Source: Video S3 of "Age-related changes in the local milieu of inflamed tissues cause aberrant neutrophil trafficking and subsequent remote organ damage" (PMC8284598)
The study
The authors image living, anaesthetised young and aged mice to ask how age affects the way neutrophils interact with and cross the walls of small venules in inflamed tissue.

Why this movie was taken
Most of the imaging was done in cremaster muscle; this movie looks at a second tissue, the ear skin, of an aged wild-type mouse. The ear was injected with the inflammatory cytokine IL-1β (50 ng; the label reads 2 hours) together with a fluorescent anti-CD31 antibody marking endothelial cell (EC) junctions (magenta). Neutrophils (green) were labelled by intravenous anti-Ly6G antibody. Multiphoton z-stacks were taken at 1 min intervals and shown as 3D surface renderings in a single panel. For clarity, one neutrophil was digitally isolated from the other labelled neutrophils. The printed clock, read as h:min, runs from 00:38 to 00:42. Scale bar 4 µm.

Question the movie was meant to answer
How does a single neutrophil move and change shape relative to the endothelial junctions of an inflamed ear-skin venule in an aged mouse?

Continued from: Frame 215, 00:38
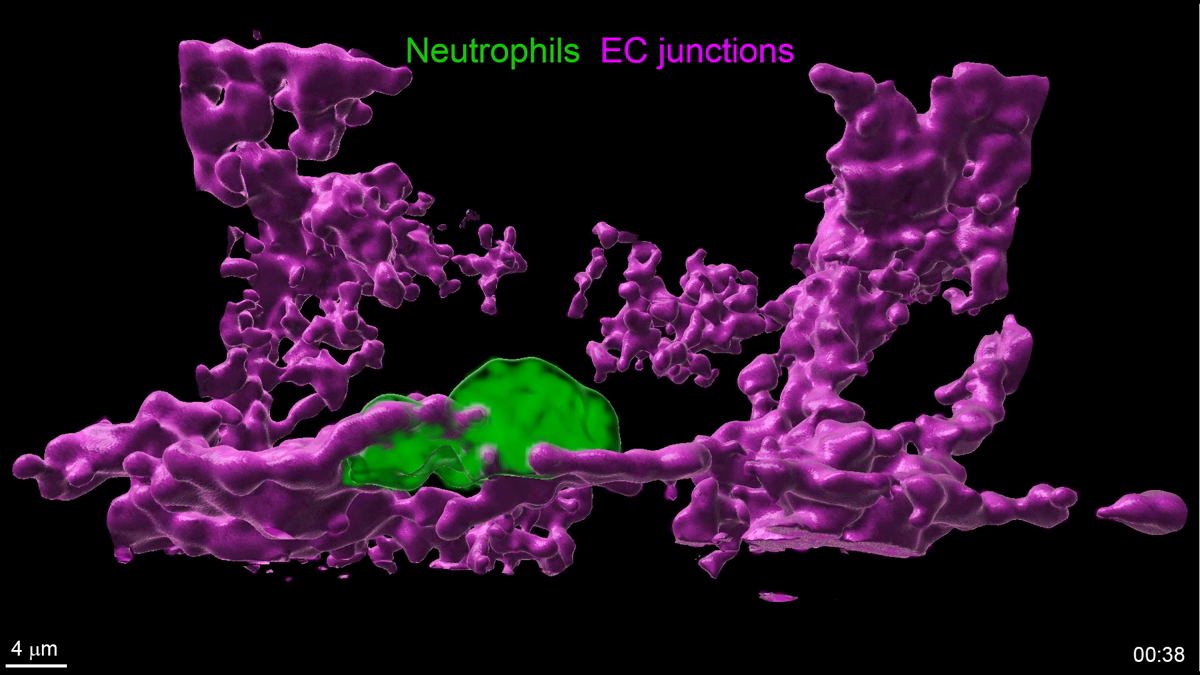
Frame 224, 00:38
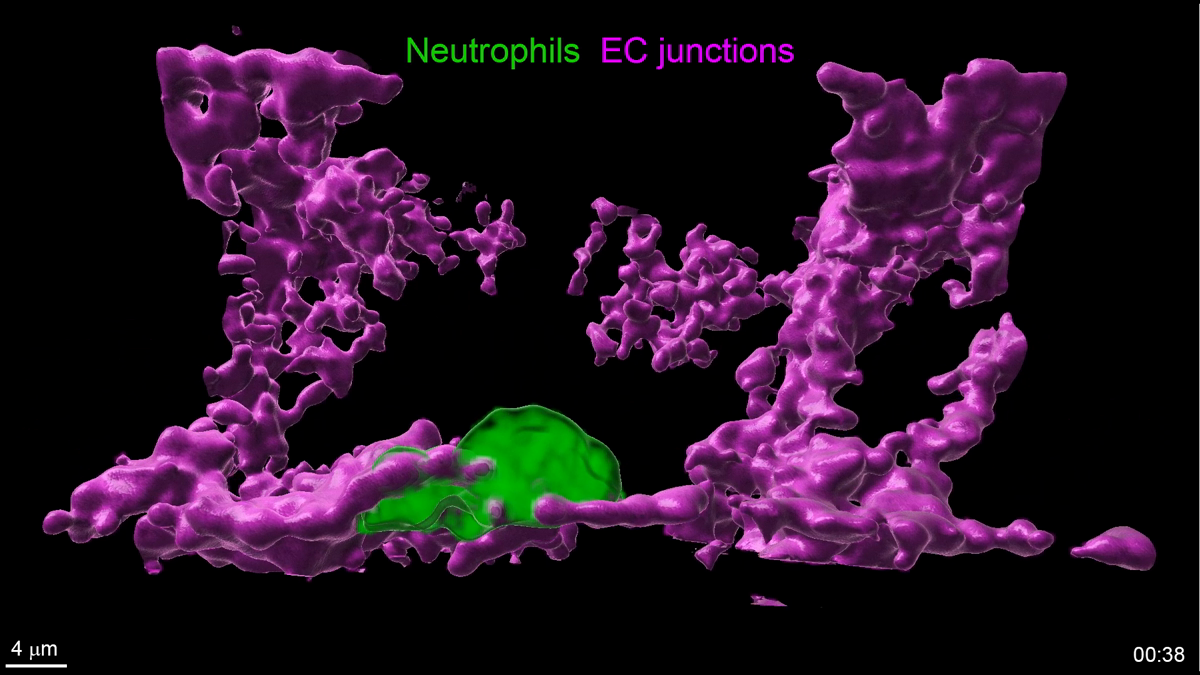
The neutrophil and the endothelial junctions have not changed, because this is still the 00:38 stack, now tilted closer to side-on. The CD31 ridge emerging behind the arching arm, and the loss of the network below the cell, are viewpoint rather than junction forming or coming apart.

This angle gives the best baseline so far for how the neutrophil is divided. The dome rises roughly 7 µm above the straighter CD31 arm, while the subendothelial part stays low and flattened, reaching only slightly below the strand. More of the visible cell therefore seems to lie on the presumed luminal side, although depth along the line of sight is hidden. A soft cell would round up where it is free and flatten where endothelium and the underlying layer confine it, which probably explains the contrast. The same split could belong to an early exit or a late return, so direction is still untested.

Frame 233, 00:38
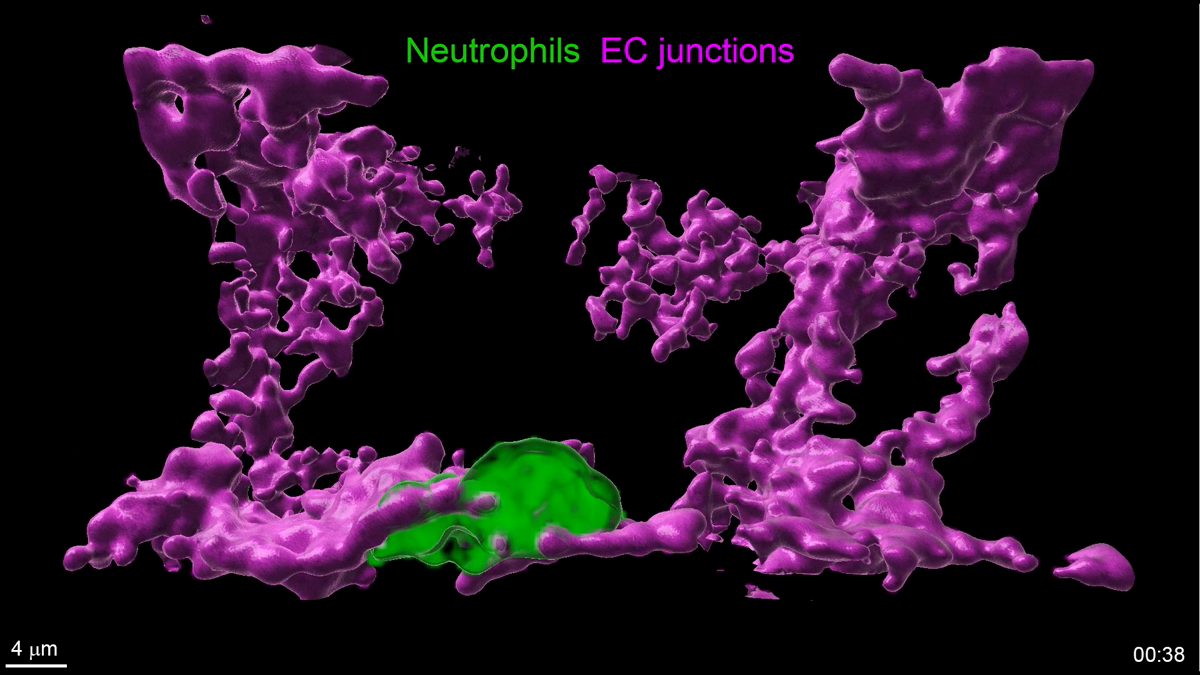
The neutrophil and the endothelial junctions have not changed: the clock still reads 00:38, and the same stack has tilted past side-on to look slightly down onto the wall. The CD31 emerging behind the dome, and the loss of most CD31 below the cell, are therefore viewpoint rather than junctions forming or coming apart.

From this side, the dome sits in front of a further stretch of CD31-bearing wall, so the open space around it is bounded by endothelium behind as well as at the flanks, as expected for a lumen. The arching CD31 arm still crosses in front of the neutrophil, with a thin rim of cell above it and the subendothelial part below. The lower edge of that part arches around a small dark hollow, so it is probably not a plain flat sheet but bends around something unlabelled, or carries short protrusions. Nothing here shows whether the cell is leaving or returning.

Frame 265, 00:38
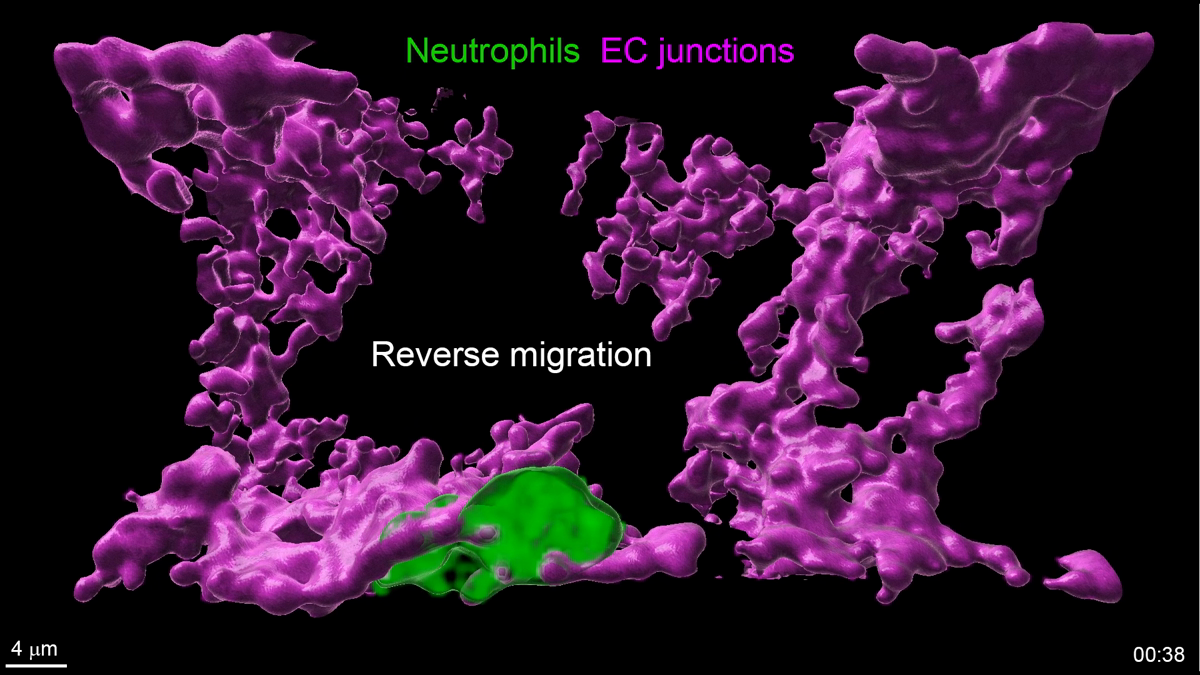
The neutrophil and the endothelial junctions have not moved, since this is still the 00:38 stack, now tilted back to its opening angle, looking down onto the wall. What is new is the authors' label, "Reverse migration": they read this cell as returning from beneath the endothelium to the lumen. On that reading, the dome is the leading part, already back on the luminal side, and the subendothelial part is the trailing remainder, so a late return now looks likelier than an early exit. The label is their interpretation, and no movement has been shown yet.

If it is right, the next stacks should show the subendothelial part draining up through the broken CD31 strand into the dome, and the strand's ends possibly coming together. In other work, reverse migration follows loss of the junctional protein JAM-C (PMC4504024) or leakage of the chemokine CXCL1 into the lumen (PMC7190919). In cremaster venules of the latter study, IL-1β alone left JAM-C unchanged and gave reverse migration in under 5% of crossings, so something beyond the cytokine may be needed here. Neither JAM-C nor CXCL1 is labelled.

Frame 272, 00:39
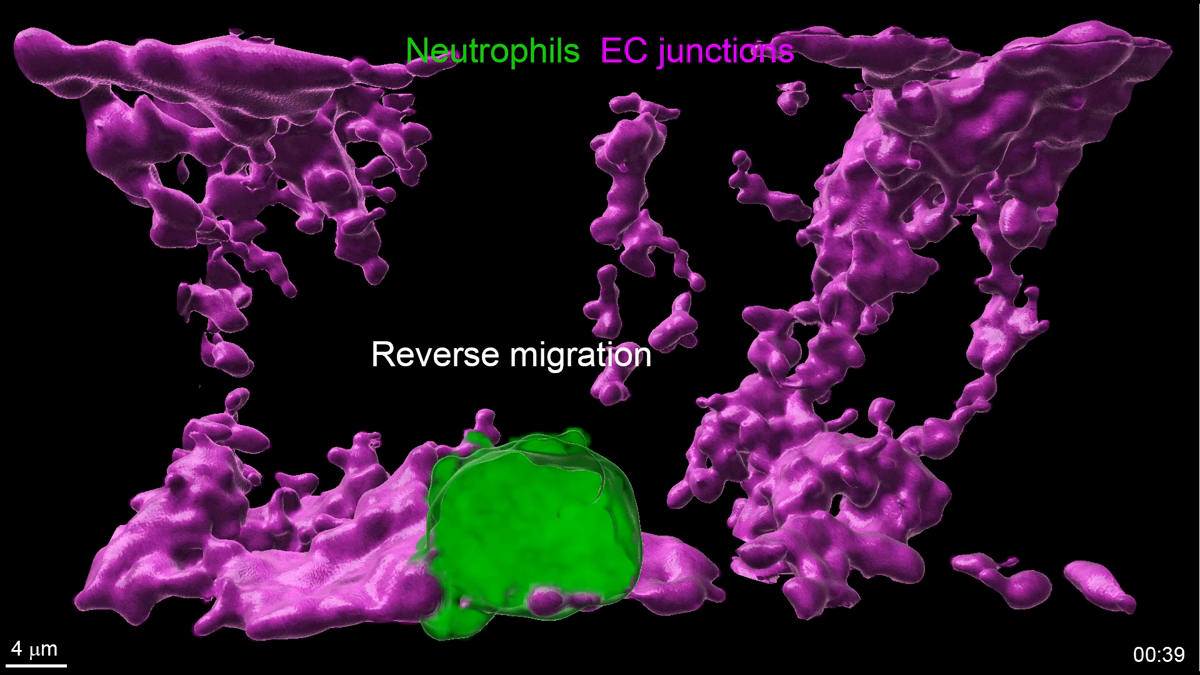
The neutrophil has now really moved: in the first new stack, it has drawn most of its body up to the presumed luminal side. Seen from the same angle, the dome has become a broad, rounded mass, standing about 10–11 µm above the straighter side of the junction instead of roughly 6, while the thin subendothelial part has shrunk to a small lobe at the cell's base. This shift supports reverse migration over early exit. Actomyosin contraction probably squeezes the trailing part through the junction while the freed body rounds up. The cell's visible outline has nearly doubled in area, too much for transfer of the subendothelial part alone, so the rendered surface either missed some of the cell before or overfills it now. Small knobs on its upper edge, one meeting a CD31 projection behind, could be protrusions or part of that overfilling.

The junction has not visibly resealed: the CD31 arm that crossed the cell now stops at its edge, leaving a gap of roughly 6 µm interrupted by one small piece. That could mean the margins were pushed apart, but CD31 surfaces also changed far from the cell, so labelling or rendering may contribute. The remaining lobe suggests the return is unfinished.

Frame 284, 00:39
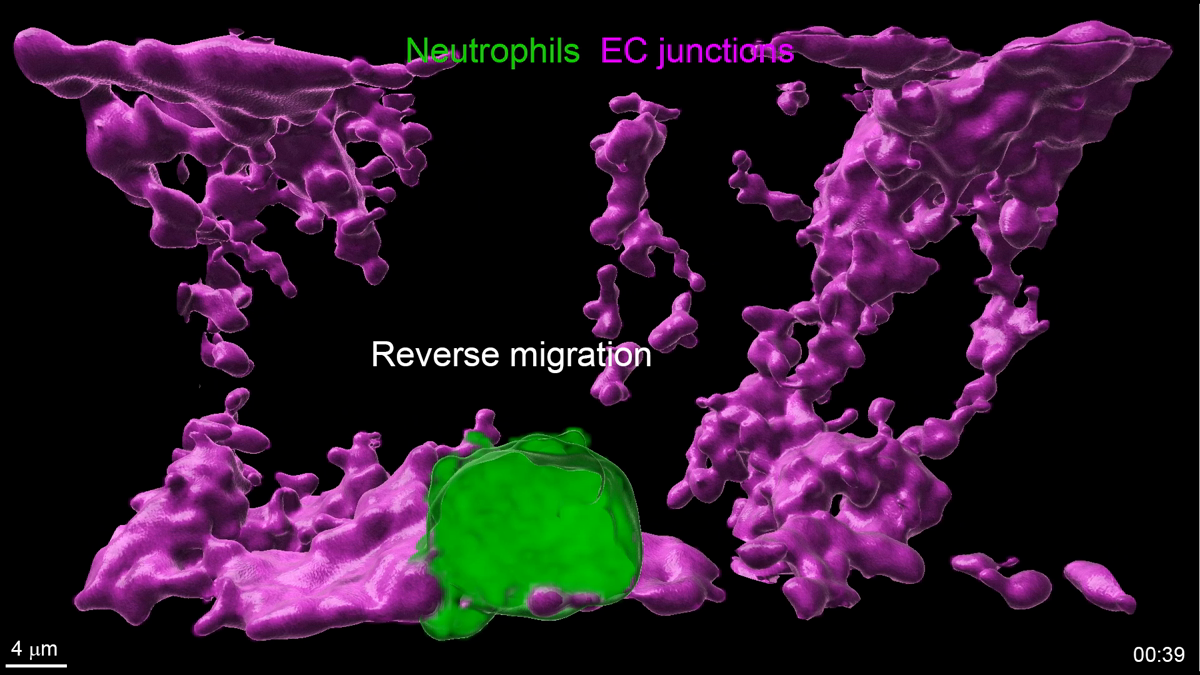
The neutrophil and the endothelial junctions show no new behaviour: the clock still reads 00:39 and the same stack is held from the same angle. The remaining basal lobe has therefore not stalled. Whether it is withdrawn, and whether the junction closes behind it, depends on the next stack.

The held view does temper my last note. The neutrophil measures roughly 14 by 12 µm, large for a mouse neutrophil, so blur and surface rendering probably inflate it. Its 11 µm height is thus a weak measure of how much cell has passed through. The shift of the bulk to the presumed luminal side is stronger evidence for reverse migration.

The basal lobe projects only about 2 µm below the broken end of the CD31 arm, as expected of a trailing edge still held at the junction, but it could also be a small protrusion gripping the wall.

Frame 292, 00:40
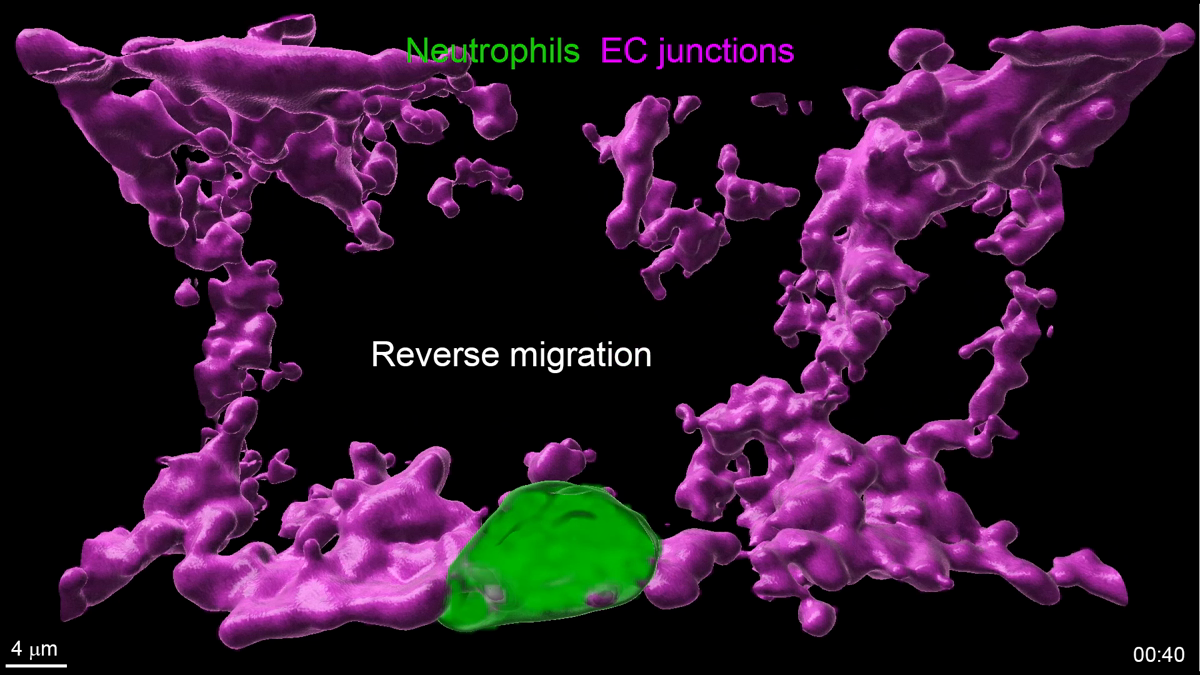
The neutrophil has pulled in its basal lobe and settled into a low wedge against the wall, consistent with the last part of its body clearing the junction on the way back to the lumen. The lobe that projected below the CD31 strand is now only a tapered end, roughly level with the end of the neighbouring CD31 arm, while the opposite side is broad and smooth. That taper is probably a trailing edge still attached near the crossing site.

The cell has also dropped from about 14 to 10 µm in overall height and lost about a third of its visible area, while its width stays near 15 µm. A cell flattening onto the luminal surface should spread as it sinks, and no spreading shows, so the earlier outline was probably overfilled; widening along the line of sight cannot be excluded. Sinking back into the wall is less likely, because no subendothelial part has reappeared.

Small CD31 pieces still interrupt the cell's base, so resealing is not shown, and CD31 outlines far from the cell changed as well.

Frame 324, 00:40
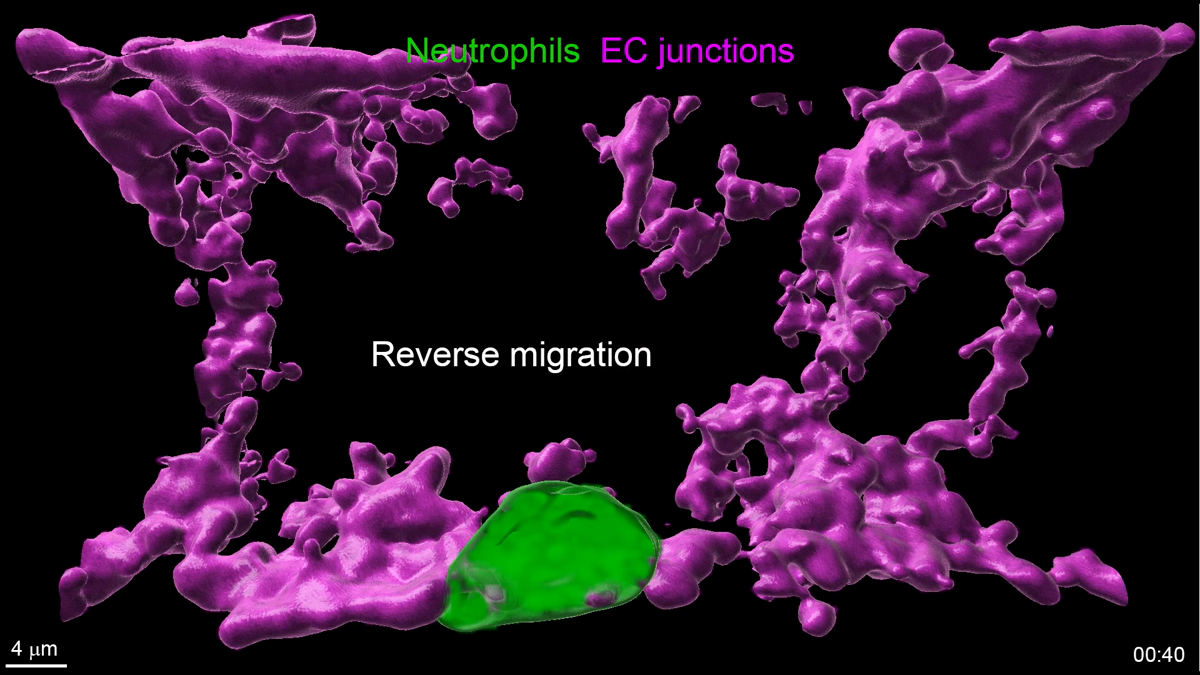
The neutrophil and the endothelial junctions show no new behaviour: this is still the 00:40 stack, held from the same angle. The stillness does not mean the cell has paused or settled on the wall.

The held view does weaken one part of my last note, because it cannot show that the cell has cleared the junction. The neutrophil's lower edge, including the tapered end, lies about as low as the CD31 arm beside it, and its body fills the space between that arm and the CD31 stretch on its other side. It could be lying on the luminal face of the wall in front of these junctions, or its base could still be plugging the opening. The loss of the subendothelial lobe still favours return to the lumen. Clear separation from the CD31 strand, or movement along the wall, would be better evidence that the crossing is complete.

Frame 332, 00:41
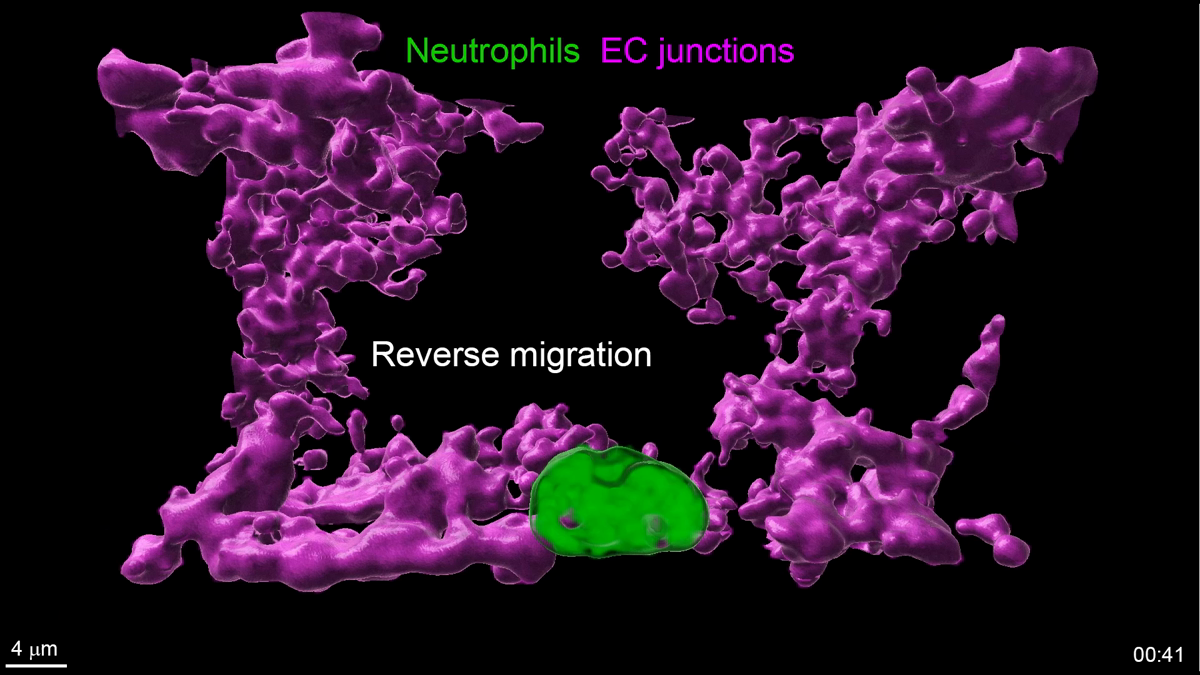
The neutrophil has lost its tapered end and drawn into a compact, smooth oval, as expected if its trailing edge has let go of the crossing site. Relative to the surrounding wall, it has also shifted about 3 µm toward its blunt side. The cell's lower edge now sits slightly above the underside of the CD31 arm that bordered the taper, and no subendothelial part shows, which strengthens the case that it is back in the lumen. It probably remains attached through integrins, either crawling or simply pulling in its rear. Its smaller size is mostly not biological, because the whole wall is displayed about 10–15% smaller.

The CD31 arm now reaches about 6 µm further along the wall, more than the roughly 4 µm the cell's rear edge vacated, and runs under the cell's edge. Some of it was therefore probably hidden by the neutrophil before, or newly rendered, and the same change makes the cell's small shift less certain. The junction may be closing behind the departing cell, but CD31 surfaces changed throughout the wall, and the cell still hides the middle of the gap. CD31 fragments also still show at its base, so full separation and resealing remain unproven.

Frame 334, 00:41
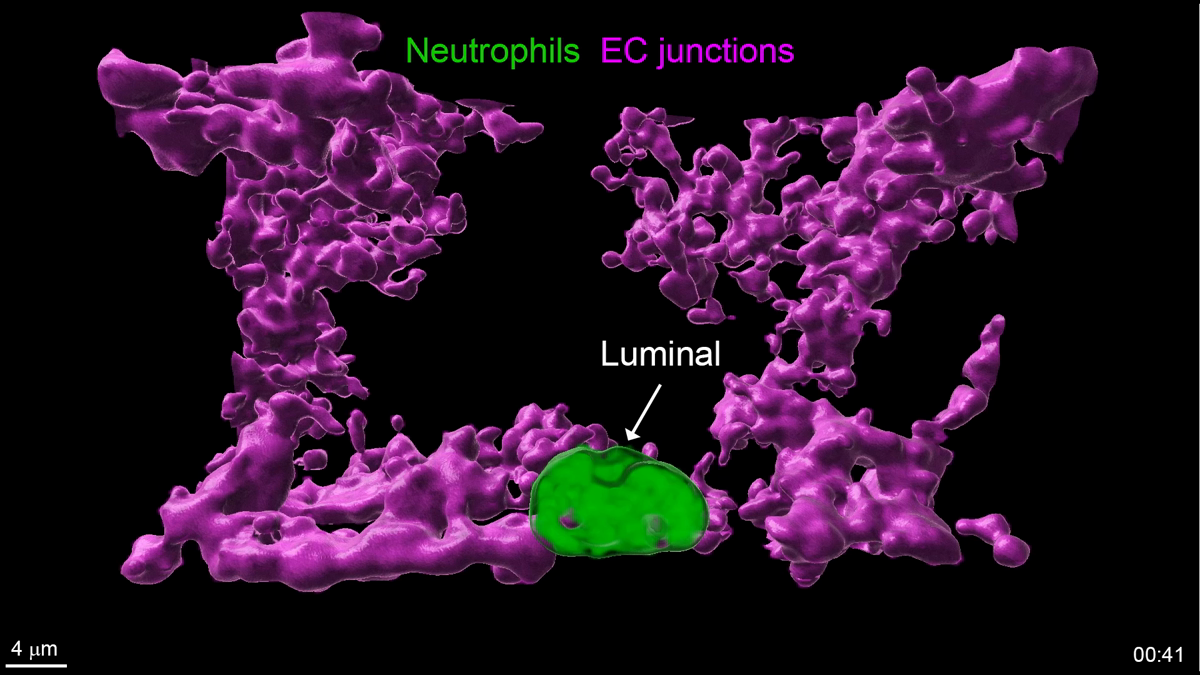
The neutrophil and the endothelial junctions have not changed, because this is still the 00:41 stack, but the authors now mark the cell as luminal. Their label places the lumen in the open space above the cell, the side I had only presumed, so the dome seen at 00:38 was already projecting into the lumen. On their reading, the neutrophil went from straddling the junction, with a subendothelial part, to lying on the luminal side within about three minutes. Rapid retraction of a partly crossed cell body is described in other inflamed venules (PMC7190919). Active contraction of the rear is the likely cause, but speed alone cannot separate it from a pull by blood flow on the luminal dome.

The label gives position, not release. One CD31 fragment at the cell's base shows sharply and another is veiled by its translucent surface, so the cell probably still presses against junctional material, with integrins likely holding it against blood flow. Junction resealing and re-entry into the circulation remain unshown.

